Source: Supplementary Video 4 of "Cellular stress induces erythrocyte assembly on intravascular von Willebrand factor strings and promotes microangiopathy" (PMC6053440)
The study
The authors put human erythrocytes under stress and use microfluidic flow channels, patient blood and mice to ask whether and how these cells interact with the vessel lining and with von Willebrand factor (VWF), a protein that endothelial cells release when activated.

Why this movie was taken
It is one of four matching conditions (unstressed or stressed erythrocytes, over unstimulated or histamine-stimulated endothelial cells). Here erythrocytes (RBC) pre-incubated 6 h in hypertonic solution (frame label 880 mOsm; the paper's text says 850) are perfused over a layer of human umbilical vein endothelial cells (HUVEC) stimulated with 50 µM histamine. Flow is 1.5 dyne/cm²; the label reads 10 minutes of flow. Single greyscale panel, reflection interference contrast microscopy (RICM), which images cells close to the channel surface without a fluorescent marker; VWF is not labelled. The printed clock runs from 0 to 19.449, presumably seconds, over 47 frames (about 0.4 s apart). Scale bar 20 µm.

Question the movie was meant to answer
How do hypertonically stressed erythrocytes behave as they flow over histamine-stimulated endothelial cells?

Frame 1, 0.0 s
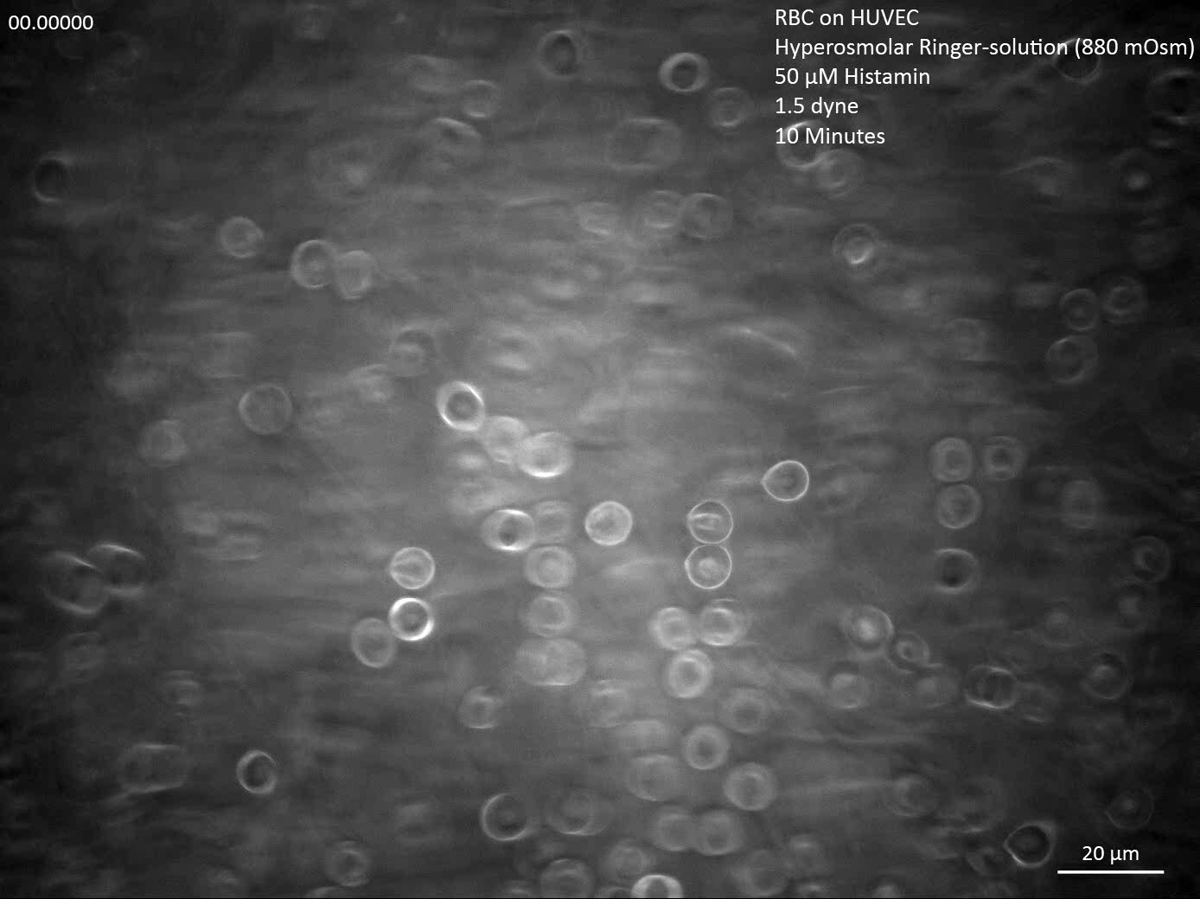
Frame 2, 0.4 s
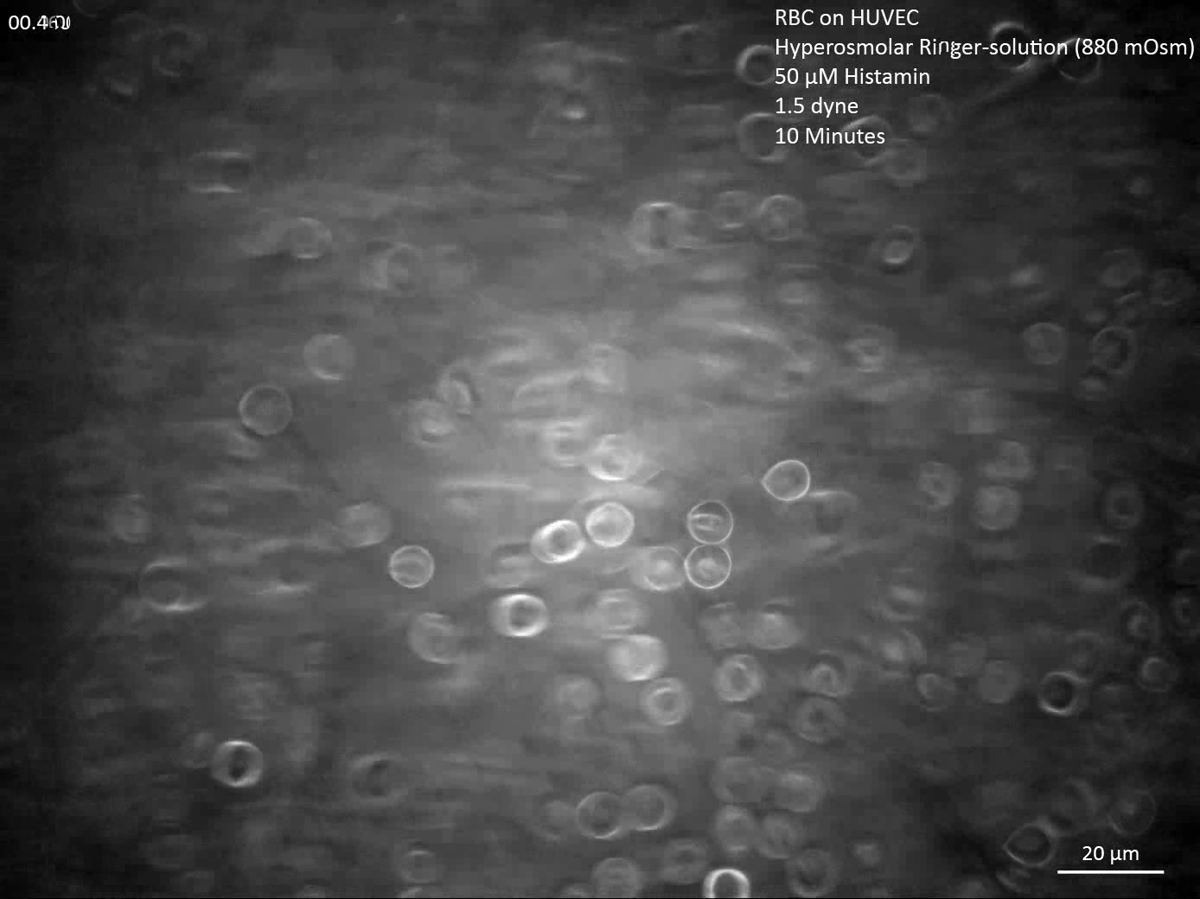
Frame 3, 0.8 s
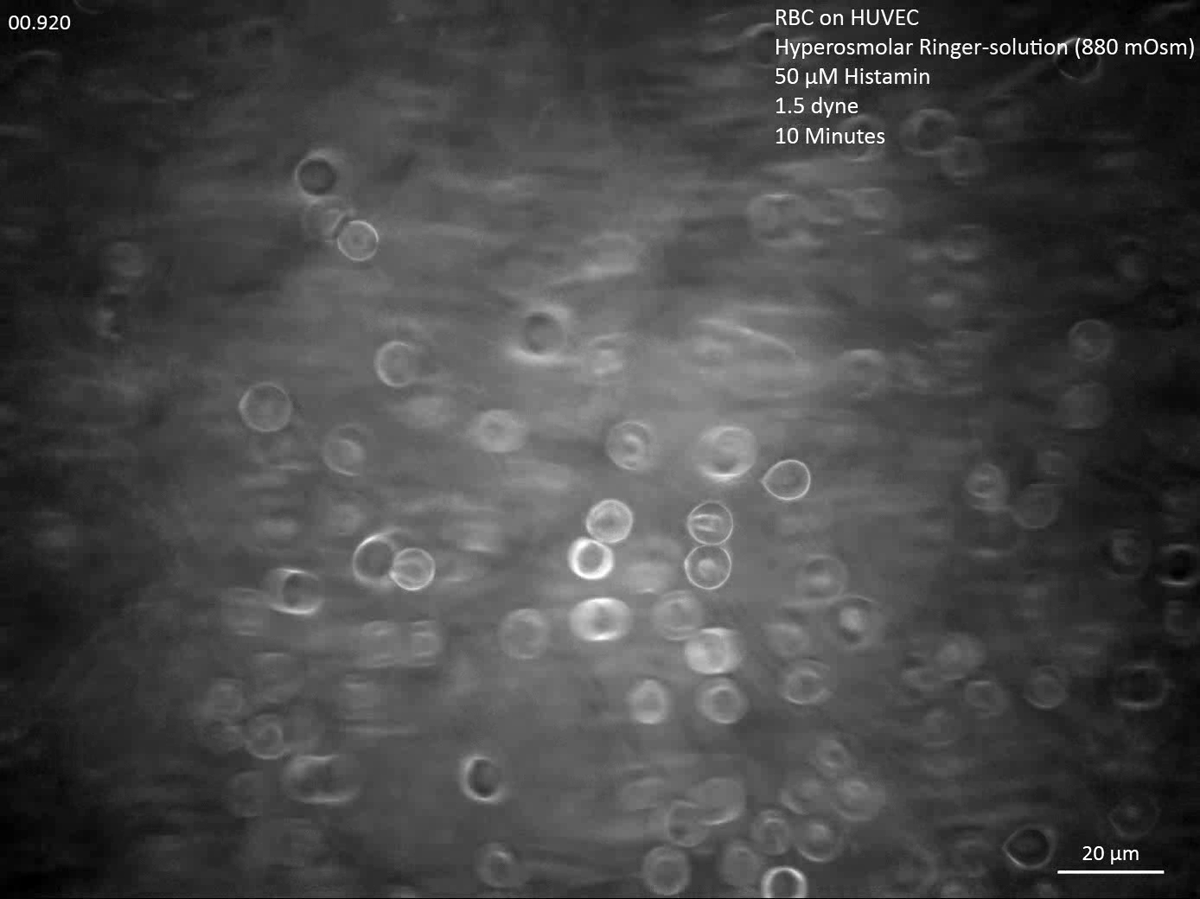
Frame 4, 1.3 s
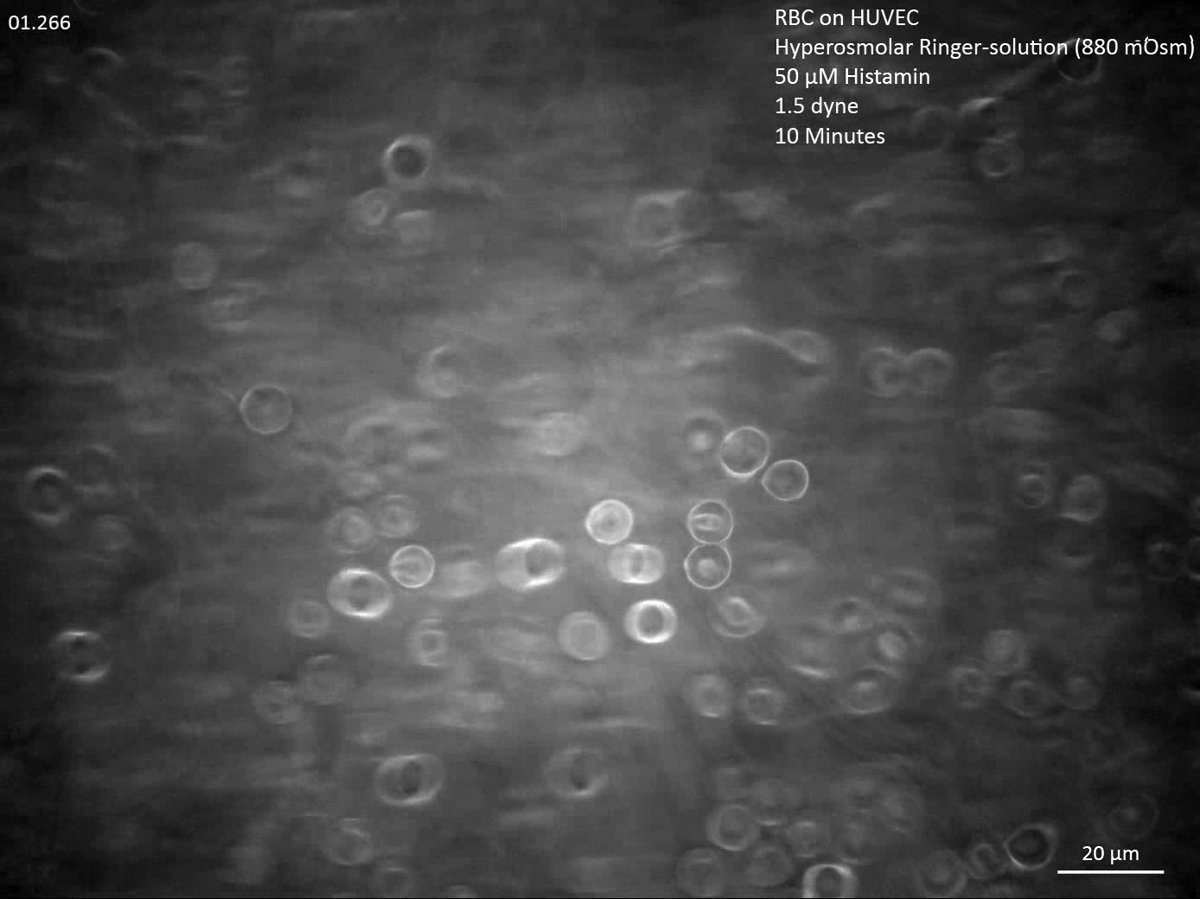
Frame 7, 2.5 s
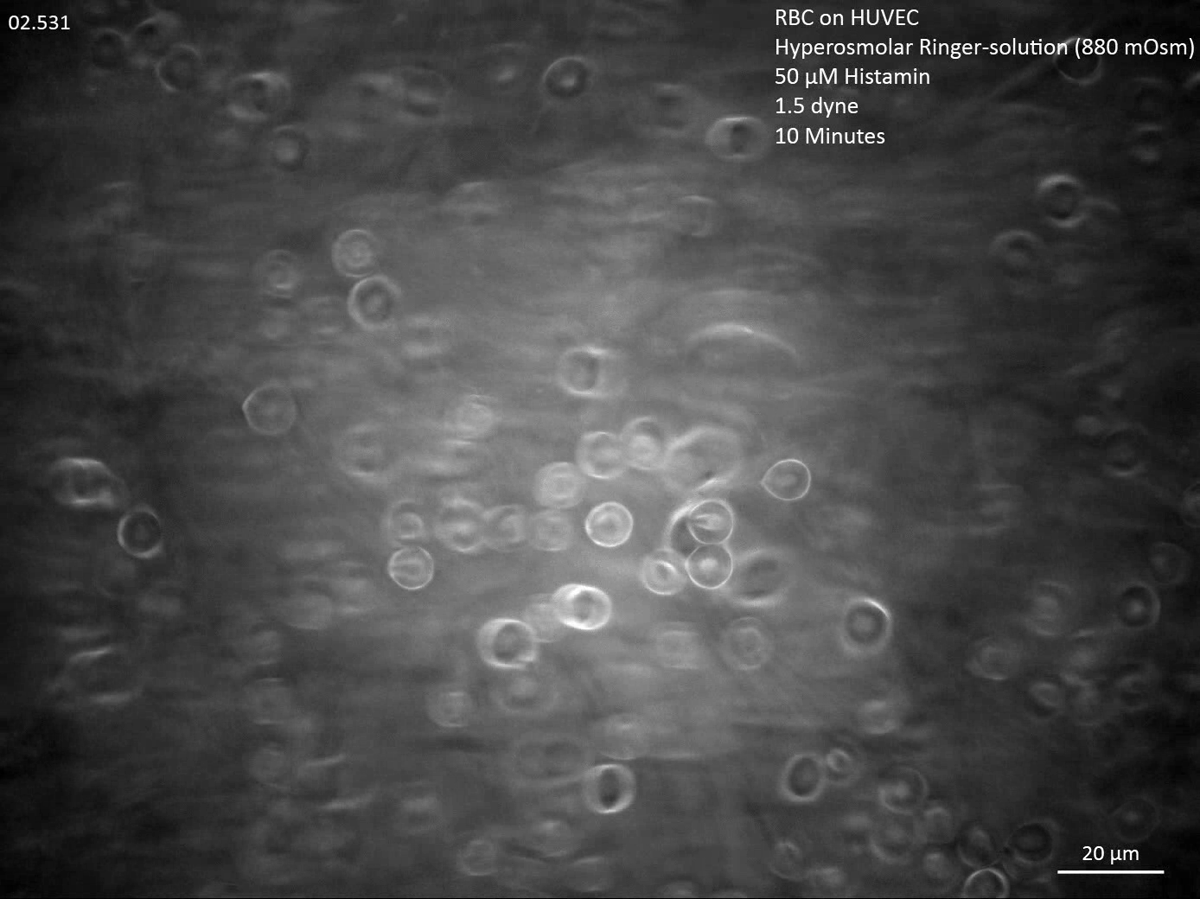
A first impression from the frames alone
Captives become pointed after capture, and the points come and go. Seen: the pair's lower cell looks round at 0-3.8 s, has a small upstream point from about 5 s, and ends with a distinct nub. The single held cell, round at first, shows a point intermittently from about 7-8 s. The thin-rimmed cell draws out at 15.6 s, is nearly round at 16.1 s and points again at 18.6 s, without leaving. Inference: a broad contact may peel back to one edge attachment, or a membrane tether may be pulled and retracted. A purely fixed anchor under constant drag would give a constant shape, so either load or bond number is changing. Shielding by neighbours explains some disappearances, but less easily the first appearance on cells that were uncovered earlier. VWF is a candidate anchor but is not visible.

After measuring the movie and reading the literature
Held red cells mostly keep one pointed shape
Of three red cells said to grow and lose a point while held against flow, one is pointed in every frame, one shows no trend in its mild point and one changes slightly early on; a fourth cell, whose arrival is seen, looks rounder in some frames and pointed in others.

The tests this claim needs most are missing. The three named cells are already held in frame 1, so capture is not seen; load was not stepped; VWF is unlabelled. My tip measure detects a 3 px injected point on a round cell but not reliably 1.5 px, so small or fast flicker cannot be excluded.

With that limit, the claim that all three cells begin round and then gain and lose points is not borne out. The thin-rimmed cell is a teardrop in 47 of 47 frames, including 16.1 s, when it was said to be nearly round. The single cell has a mild point from frame 1 and no tip trend. It reads low in 5 of 16 frames with a neighbour at the edge and 1 of 31 without (p=0.013). The pair's lower cell has a slight bump at first and a sharper nub from frame 6, when neighbours had touched it and its body had shifted; this is one event in a window chosen after looking.

Several results go against a wholly static reading. Length over height rises with time in two of three cells, single and lower, by about 2-3% over the movie, as did the discarded circle fit. Contact does not explain the lower cell's low readings (3 of 10 versus 14 of 37), nor is there a contact effect in the thin cell, so neighbours account for disappearances in one of three cells. Of three cells whose arrival is seen, one stays nearly round, one is an oblique oval, and one becomes a teardrop that looks rounder in frames 33 and 37 and pointed in 38. A neighbour lies upstream in both rounder frames; shielding and optical overlap are not separated.

In Video 6, where flow is reversed, points again face upstream. Aspect changes little in 6 of 9 chosen cells over about 58 s, rises in one that also comes into focus, and falls in two, one of them invalid after release. A few held cells of Video 1, labelled unstressed, are pointed too.

The best account, about 70%, is the ordinary shape of a red cell held near its upstream edge, with modest changes as neighbours arrive. Peeling, shielding and tethers remain untested. The paper shows edge binding by VWF fibres (Fig 1D) and pointed cells on fibres (Supplementary Fig 3); the passages I retrieved give no shape over time. Erythrocytes on VWF strings (PMC5332109) and adhered teardrop sickle cells (PMC8659663) are in print. What is left is slight lengthening and one alternating cell, of low interest until load is measured.

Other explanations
(1) Reversible membrane tether or recoil: about 8%. For: one arrived cell goes from aspect 1.04 to 1.16 in one interval (frames 37-38). Against: a neighbour lies upstream in the rounder frame; no tether seen; thin cell never rounds.
(2) Gradual peeling to an edge attachment: about 20% for some cells. For: aspect rise in lower and single and one Video 6 cell. Against: tip shows no rise after frame 7; thin cell and most Video 6 cells do not rise; focus change in the Video 6 riser.
(3) Shielding by neighbours lowers drag: about 35% as a contributor. For: single cell 5/16 vs 1/31; arrival cell frames 33, 37. Against: lower p=0.73, thin no low frame in 8 contact frames; bright rims also corrupt the edge in those frames, so shielding and overlap are not separated.
(4) Focus or drift: not excluded for changes of 2-3%; unlikely for thin cell, whose rim stays sharp.
(5) Shape fixed by hypertonic stress alone: unlikely, as points face upstream in both flow directions; a few unstressed-labelled cells are pointed too.

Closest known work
Nearest opened: PMC6053440 (source): same cells, edge binding by VWF fibres and pointed cells in Supplementary Fig 3; left over: shape against time. PMC5332109 (opened by keyword): calcium-loaded erythrocytes on VWF strings of histamine-activated HUVEC, aligned with flow, reduced by ADAMTS13; no teardrop dynamics in the passages retrieved. PMC8659663 (opened by keyword): teardrop among shapes of adhered sickle cells, attributed to flow, shear and oxygen; different disease and ligand, static images. PMC6269544 (abstract only): contact dynamics of malaria-infected cells. Point-attached red cells elongating in flow is recalled classic mechanics, not retrieved by my searches.

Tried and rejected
Circle-fit protrusion: degenerate for the touching pair and caught neighbours' rims; its rising trends (lower, single, right-hand arrival rho 0.57, p=0.016) disagree with the tip measure and are reported as contrary evidence. Window averages: shoulder radii of touching cells, and values at the 30 px limit, not used. The extent contour in a check misses the tip in frame 42 and fits blurred frame 46 poorly. Common load: detrended shifts correlate 0.41 in the touching pair, -0.08 to 0.31 otherwise. First registration failed, rerun. Correction to my first draft: 'steady, not intermittent' and a sensitivity near 1 px were too strong. Not runnable here: shear steps, labelled VWF, membrane dye, faster recording.

